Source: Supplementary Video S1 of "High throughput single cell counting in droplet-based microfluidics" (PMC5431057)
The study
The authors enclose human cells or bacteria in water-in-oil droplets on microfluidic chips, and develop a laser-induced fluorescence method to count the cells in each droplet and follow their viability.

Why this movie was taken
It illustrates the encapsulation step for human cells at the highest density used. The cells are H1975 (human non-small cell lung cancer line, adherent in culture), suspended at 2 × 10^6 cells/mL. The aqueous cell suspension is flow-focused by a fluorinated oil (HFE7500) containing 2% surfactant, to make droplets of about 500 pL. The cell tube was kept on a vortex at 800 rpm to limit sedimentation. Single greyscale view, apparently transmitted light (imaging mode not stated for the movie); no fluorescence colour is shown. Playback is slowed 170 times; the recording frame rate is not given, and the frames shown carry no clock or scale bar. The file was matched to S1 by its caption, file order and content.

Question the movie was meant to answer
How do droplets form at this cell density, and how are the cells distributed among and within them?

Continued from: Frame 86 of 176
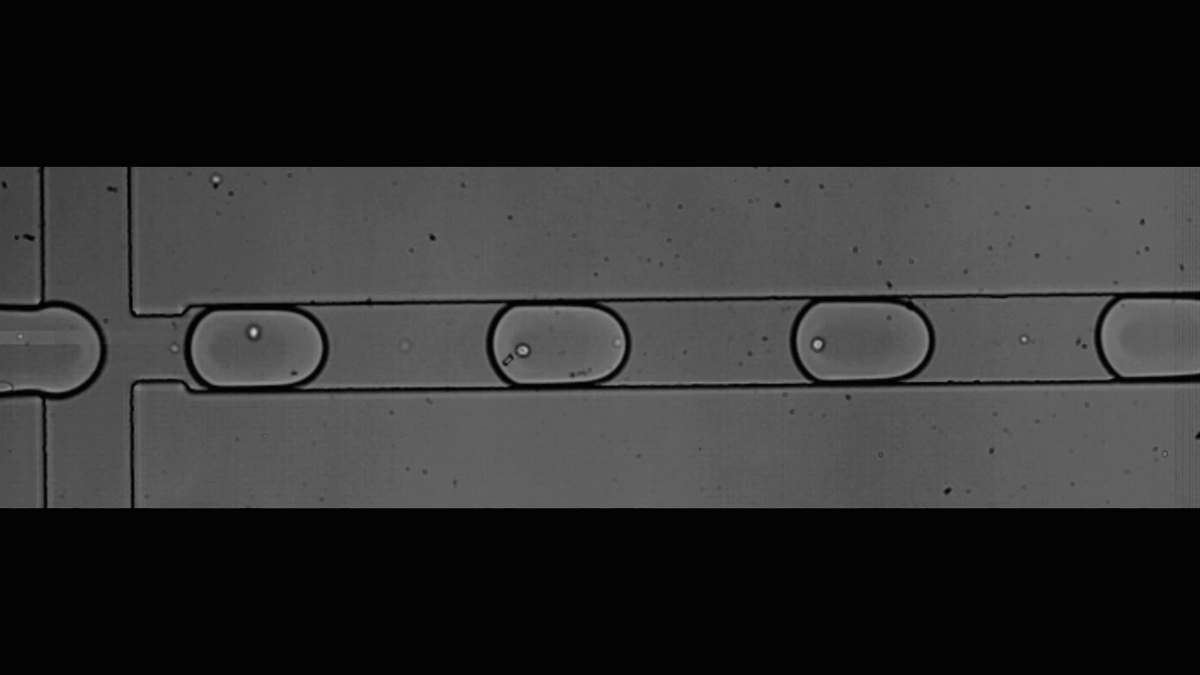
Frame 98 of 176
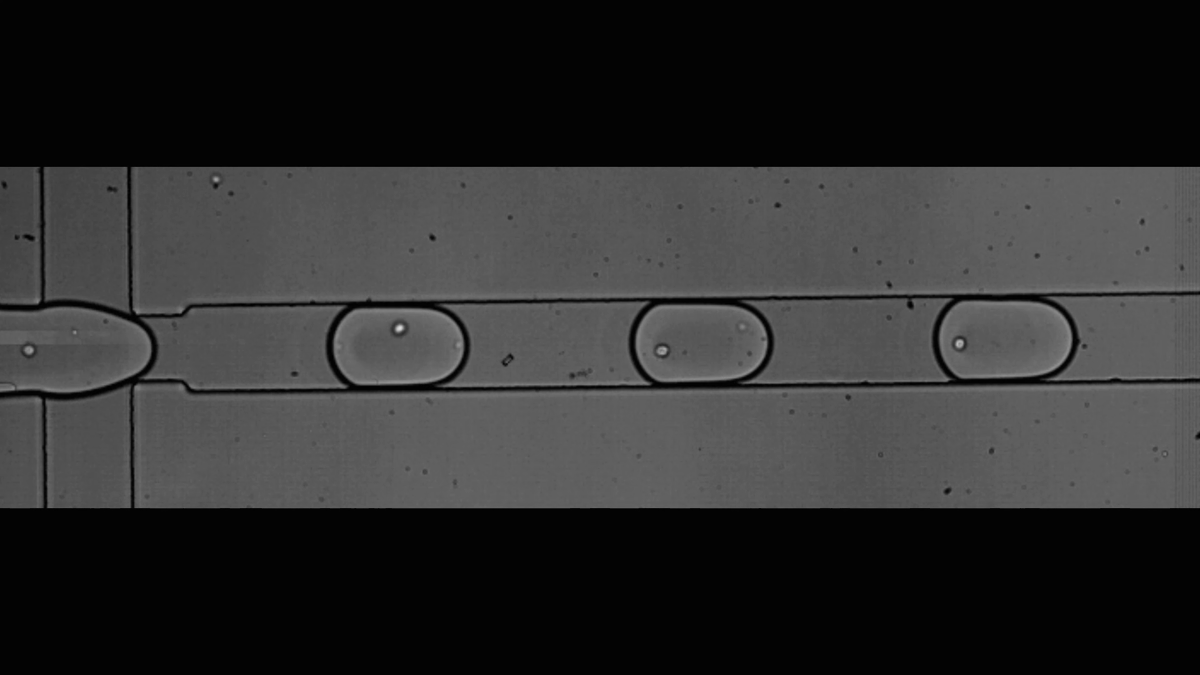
The suspension refills the junction and brings in a sixth H1975 cell, round and refractile, near the midline and far behind the tip. As before, the tip creeps at about a quarter of droplet speed while its bulb widens, then reaches about two-thirds of it as it tapers into the outlet, probably because the bulb now obstructs the oil. The cell has reached only about half droplet speed in the wide inlet. No waist has formed, so its compartment is undecided. The speck ahead of it also travels with the suspension and is probably fine debris.

The three newest droplets still hold one cell each, but the cells have begun to move differently. The fifth, well off the midline, creeps forward by about 3% of the droplet's length, while the third and fourth, nearer the midline and the rear, slip back by 1–3%. Slow internal circulation would move them in opposite directions in this way.

A probable satellite outruns the oldest single-cell droplet and reaches the rear of the empty one leaving view, while a slower one is overtaken by the newest droplet. This supports oil moving at different speeds at different depths. The small body in the middle droplet slips back and sideways, so it may lie in oil above or below rather than inside.

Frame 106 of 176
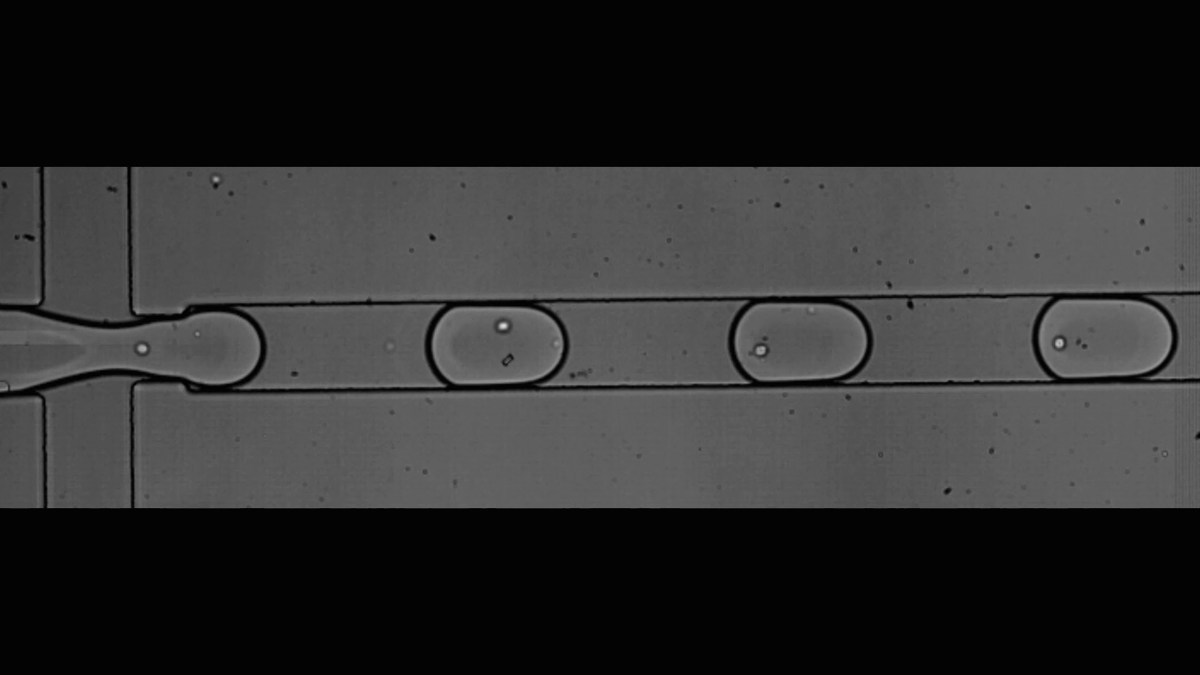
The sixth H1975 cell is now crossing the waist of the aqueous thread and will probably be the fourth in a row to be enclosed alone. Oil squeezes the thread into a smooth neck at the junction while its tip swells into the wider outlet. The tip first slightly outpaces the finished droplets, then matches them. The cell speeds up from about two-thirds of droplet speed to nearly twice it, as expected when the same flow must pass through a narrowing thread, and now lies just beyond the narrowest point. The neck is unbroken, so enclosure is likely but not yet seen. The fine speck stays ahead, in the forming bulb, though the cell has begun to close the gap.

The fifth cell keeps creeping forward off the midline, by another 3–4% of the droplet's length, while the third and fourth now nearly keep their places near the rear. Redistribution is therefore slow but real, and depends on where a cell sits. The pale body at the newest droplet's rear emerges behind it at about a quarter of droplet speed, confirming that it was in the oil. Another moves with the droplet's front, so its location remains uncertain.

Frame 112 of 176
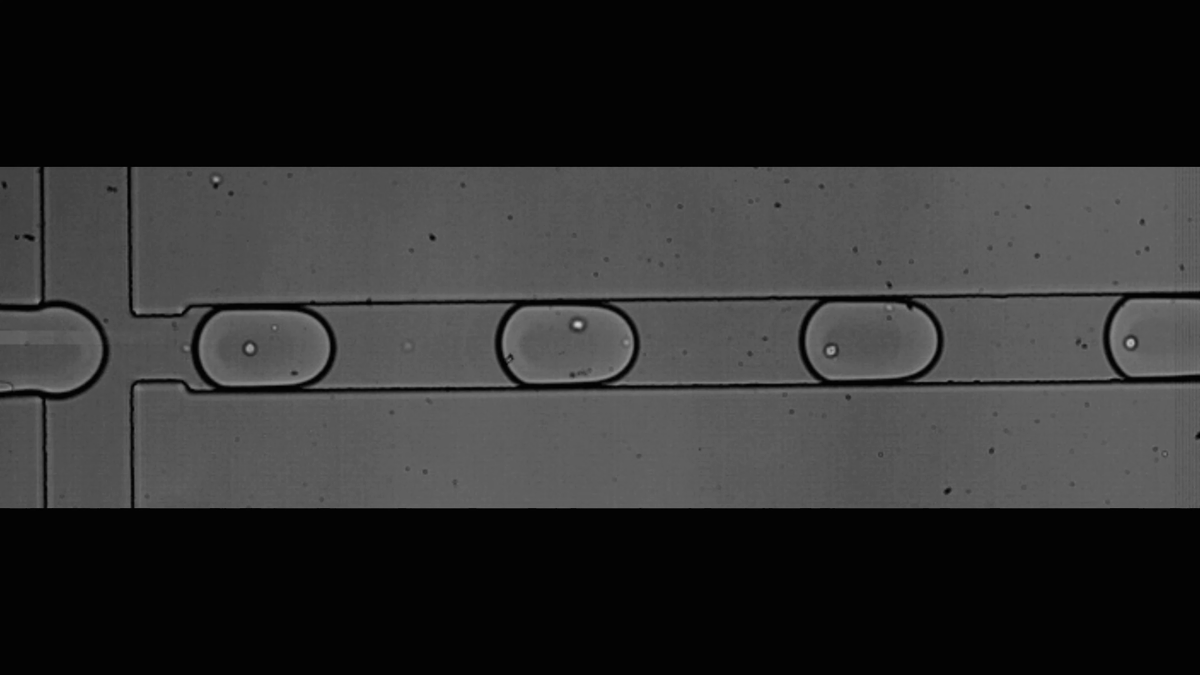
The sixth H1975 cell is now sealed in a compartment of its own, the fourth single in a row. Oil tightens the smooth neck into a narrow waist at the outlet entrance, then the thread breaks and the remaining suspension recoils. The cell moves nearly twice as fast as the tip while leaving the neck, then slows almost to droplet speed as the flow spreads into the full-width bulb. It stops gaining just behind the droplet's middle, again fitting a fairly early crossing of the neck. It closes about half its gap to the fine speck ahead, which is enclosed with it.

Eight droplets now hold six cells: three empty, four singles and one pair, or 0.75 per droplet. With a mean near one, any given four droplets would all be singles only about 2% of the time, but so short a series cannot show that cells arrive at ordered intervals. No new cell is clear in the recoiled suspension.

A probable satellite again marks the break. The fifth cell continues its slow forward drift off the midline, while the fourth keeps its place near the rear of its droplet.

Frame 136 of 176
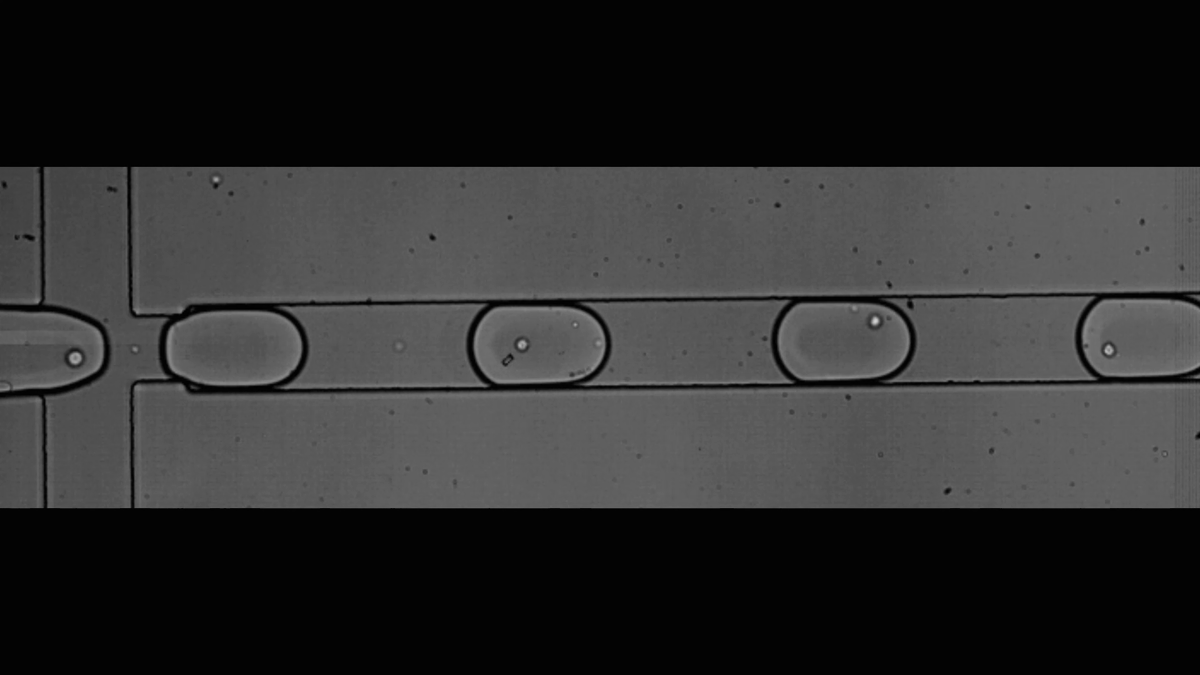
The seventh H1975 cell arrives too late for this cycle, so the run of singles ends with a droplet that shows no clear cell. As oil squeezes the aqueous thread, this cell is still in the wide inlet, moving at about 70–80% of droplet speed. The neck breaks downstream of it, and the cell slows as the squared-off end of the remaining suspension recoils just ahead of it, so it will probably enter the next droplet near its front. Nine droplets now hold six cells: four empty, four singles and one pair, still compatible with random loading.

Inside the finished droplets, the fifth cell has drifted from the middle into the front third, and the fine speck beside the sixth cell has moved forward by nearly a fifth of its droplet's length. Both lie well off the midline. The sixth cell, on the midline, slips back by about 2%, and the fourth, near the rear, only moves slightly outward. Motion forward along the flank and backward near the midline is what internal circulation would produce; oil passing along the droplet edges may drive it. A probable satellite again marks the break.

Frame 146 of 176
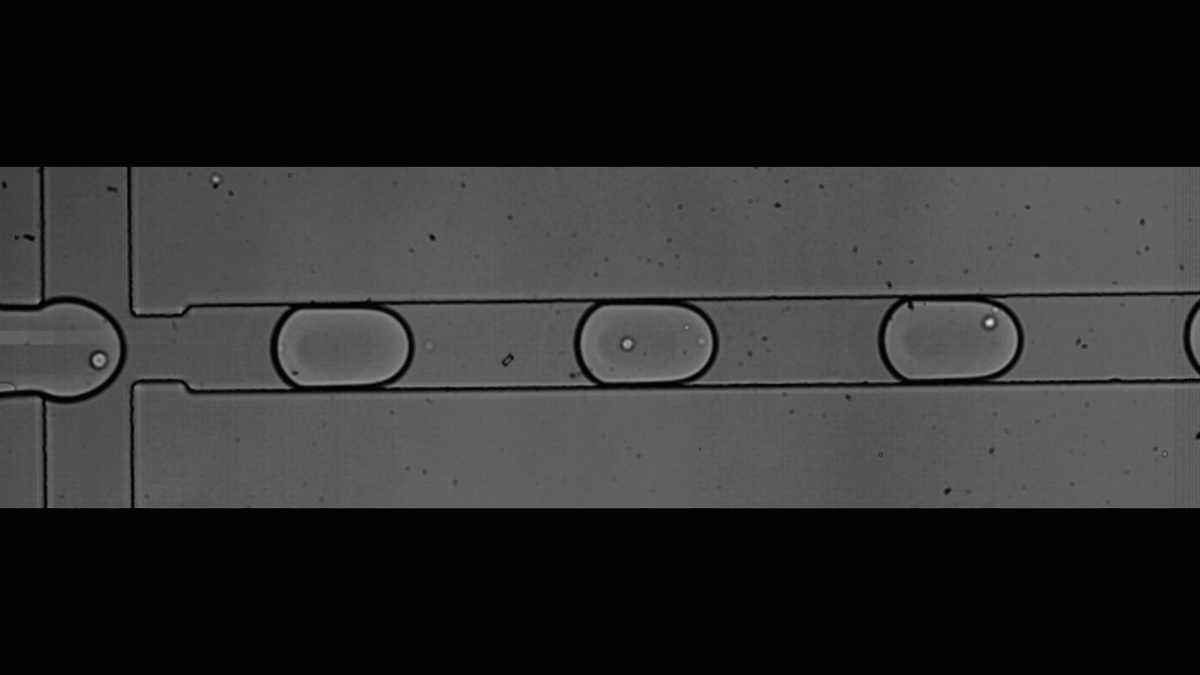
The suspension is refilling the junction and keeps the seventh H1975 cell just behind its tip, making this cell a strong candidate to be carried into the next droplet. After the break, interfacial tension rounds the squared-off end. The tip barely advances at first because incoming fluid widens it into a bulb that bulges into the side-channel openings. It then creeps forward at less than a third of droplet speed. The cell almost stops as the end rounds up, then moves at about a quarter of droplet speed, as expected when the flow spreads into this bulb, and it closes a little of the gap to the tip. No neck has formed, so its enclosure is not yet settled.

The fifth cell continues forward off the midline and has begun to turn inward near the droplet's front, while the sixth, near the midline, slips back only about 1%. Beside the fifth cell, a pale body that had slid back along the droplet now moves forward along its flank up to about 1.4 times as fast as the droplet. If it is an oil-borne satellite, as similar bodies proved to be, oil there outruns the droplet and could drive this circulation. Oil is known to bypass confined droplets through the corners of rectangular channels (PMC6555794). The probable satellite from the last break catches up with the empty droplet's rear, as in earlier cycles.

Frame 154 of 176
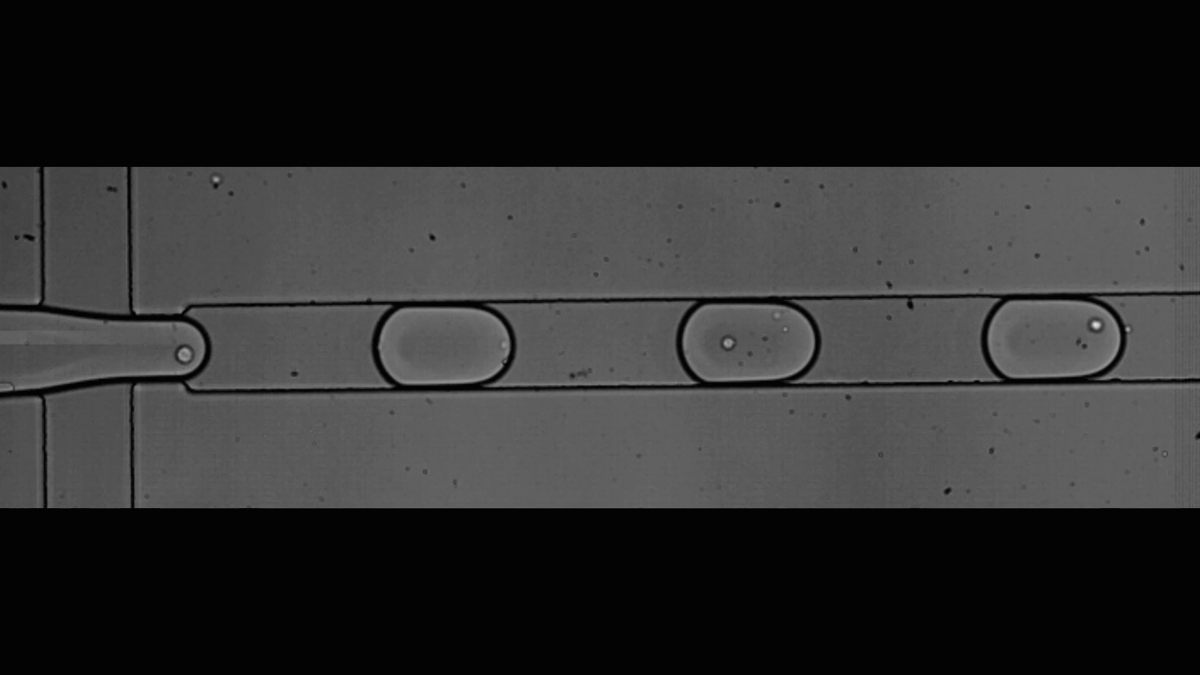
The suspension has switched from filling the junction to its fast phase, and the seventh H1975 cell has ridden into the outlet just behind the tip. Oil held back by the bulb probably squeezes it into a slim finger, because the side bulges disappear as the tip speeds up from about 40% of droplet speed to slightly above it. The cell accelerates in step and keeps its gap to the tip. Earlier cells gained on the tip because they crossed a narrow neck while the tip was already spreading out; this one has travelled with the front throughout. It will almost certainly join the next droplet, near its front, but the tapered thread is unbroken and no eighth cell is clear behind it.

The fifth cell drifts only slightly farther forward while turning inward, and the sixth slips back by about 1%. The two specks near the sixth behave differently. The fine one, which came through the inlet with this suspension and is therefore cargo, has stopped moving forward and now turns inward and back, as internal circulation would carry it. The paler one slips back and outward along the path taken by earlier oil satellites, so it is probably outside the droplet.

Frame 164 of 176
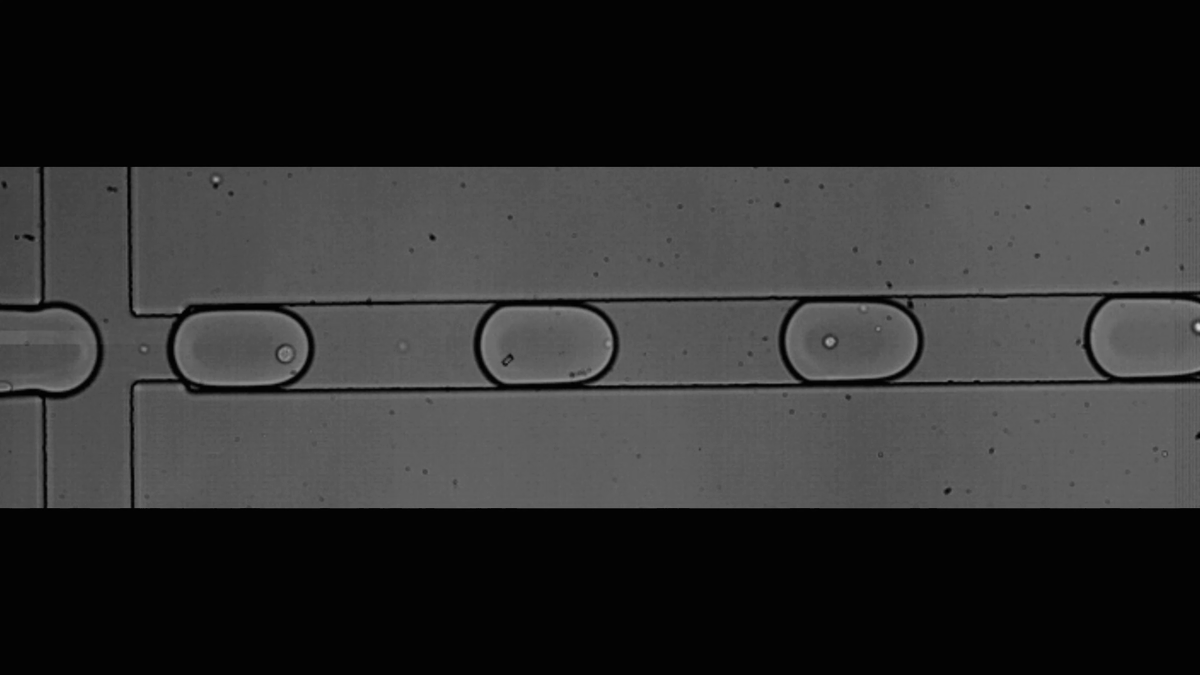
The seventh H1975 cell is now sealed alone near the front of its droplet, confirming the prediction made when it just missed the previous one. Oil constricts the aqueous thread upstream of it, the neck narrows and breaks, and the remaining suspension recoils. The cell, tip and finished droplets all move at about the same speed, and the cell's gap to the tip barely changes. It was already beyond the waist and so missed the jet that pushed late-arriving cells forward. Arrival time therefore sets both which droplet a cell enters and where it first sits.

Ten droplets now hold seven cells: four empty, five singles and one pair. Mean loading of 0.7 remains compatible with random arrival around one. No eighth cell is clear behind the break.

A new probable satellite marks the break. The previous one drops out behind the empty droplet at about a quarter of its speed, so it had not merged. The sixth cell slips back only about 1% of the droplet's length, while the fine speck enclosed with it moves back by about 7%, so circulation must differ between their positions. The paler body beside them reaches the droplet's flank, as earlier oil satellites did.

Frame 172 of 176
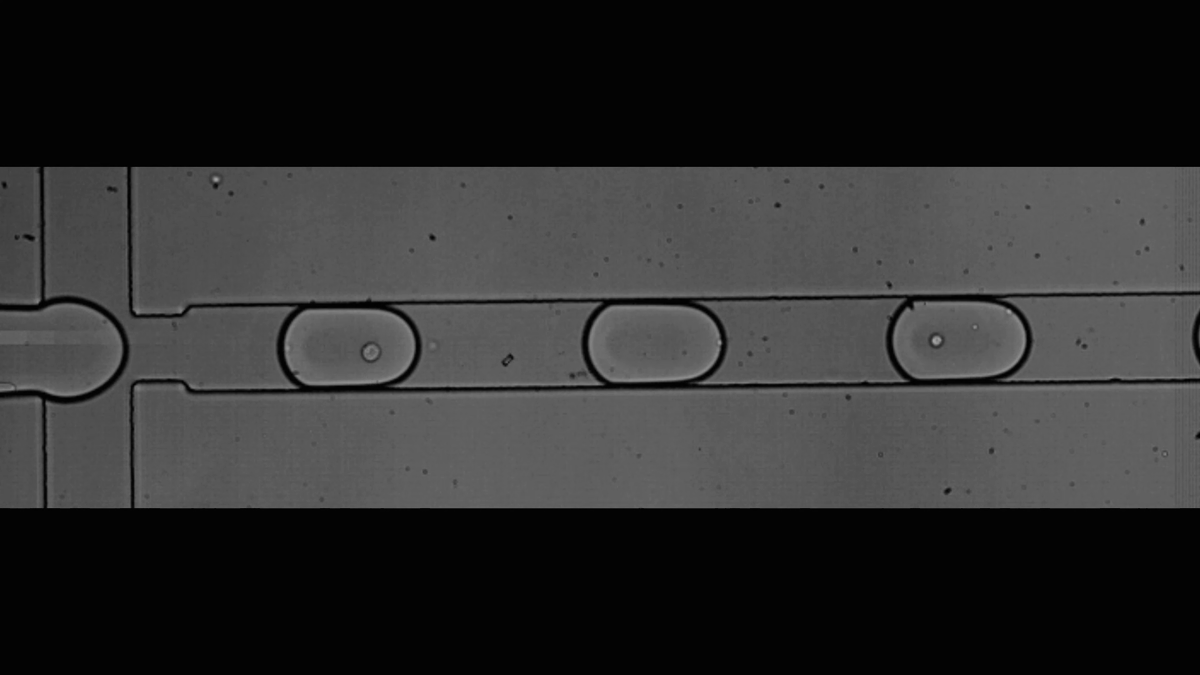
The seventh H1975 cell is already being redistributed inside its new droplet, so the place set by its arrival time is only temporary. It moves at about four-fifths of the droplet's speed, slipping steadily from just behind the front to about a third of the way back. Internal circulation probably carries it: oil passing along the droplet edges would drag the sides forward and return fluid rearward near the midline. The fine speck enclosed with the sixth cell fits this loop, having moved forward off the midline, turned inward near the front and now moving back. The pale body on that droplet's flank slides forward faster than the droplet, as expected if oil at the edge outruns it. The sixth cell slips back about twelve times more slowly than the seventh, so the effect depends on position, probably including unseen depth.

The suspension refills the junction, its tip creeping at about a quarter of droplet speed as the bulb widens. No neck or clear eighth cell appears, so the tally remains seven cells in ten droplets: regular compartments, irregular loading.

The latest probable satellite catches up with the new droplet and overlaps its rear, while another ahead lags, again fitting oil layers of different speed.

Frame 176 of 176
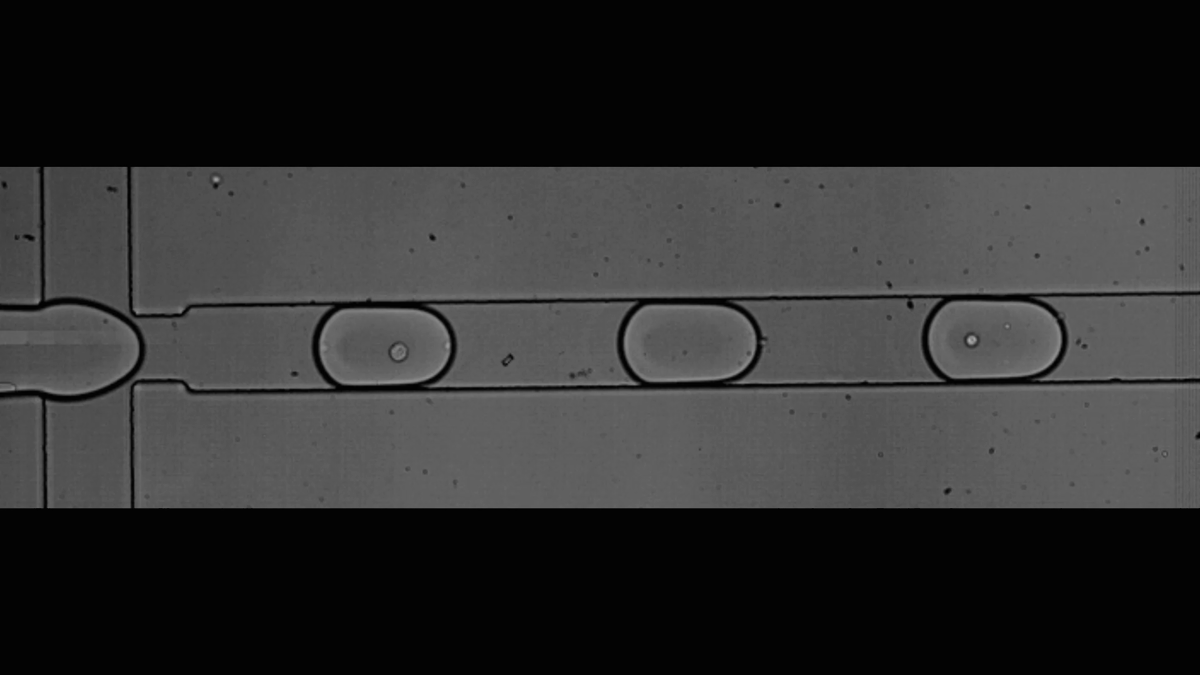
The cell suspension is turning from slow filling to the fast phase of an eleventh cycle as the movie ends. Its blunt tip becomes pointed, its side bulges begin to flatten, and it advances at about half droplet speed, up from about a quarter, probably because oil is now building up behind the bulb. No neck has formed and no eighth H1975 cell is clear in the thread.

The seventh cell keeps slipping back at about four-fifths of droplet speed, and now lies roughly 40% of the way from front to rear. The sixth barely shifts, again fitting position-dependent internal circulation.

The droplet overtakes the slow pale body ahead, while the satellite at its rear now keeps pace with it.

The final tally is seven cells in ten droplets: four empty, five singles and one pair. If the true mean is one, seven or fewer cells would occur about one time in five. Pinch-off is therefore regular while cell loading is irregular, and random arrival remains sufficient to explain it; viability cannot be judged here.

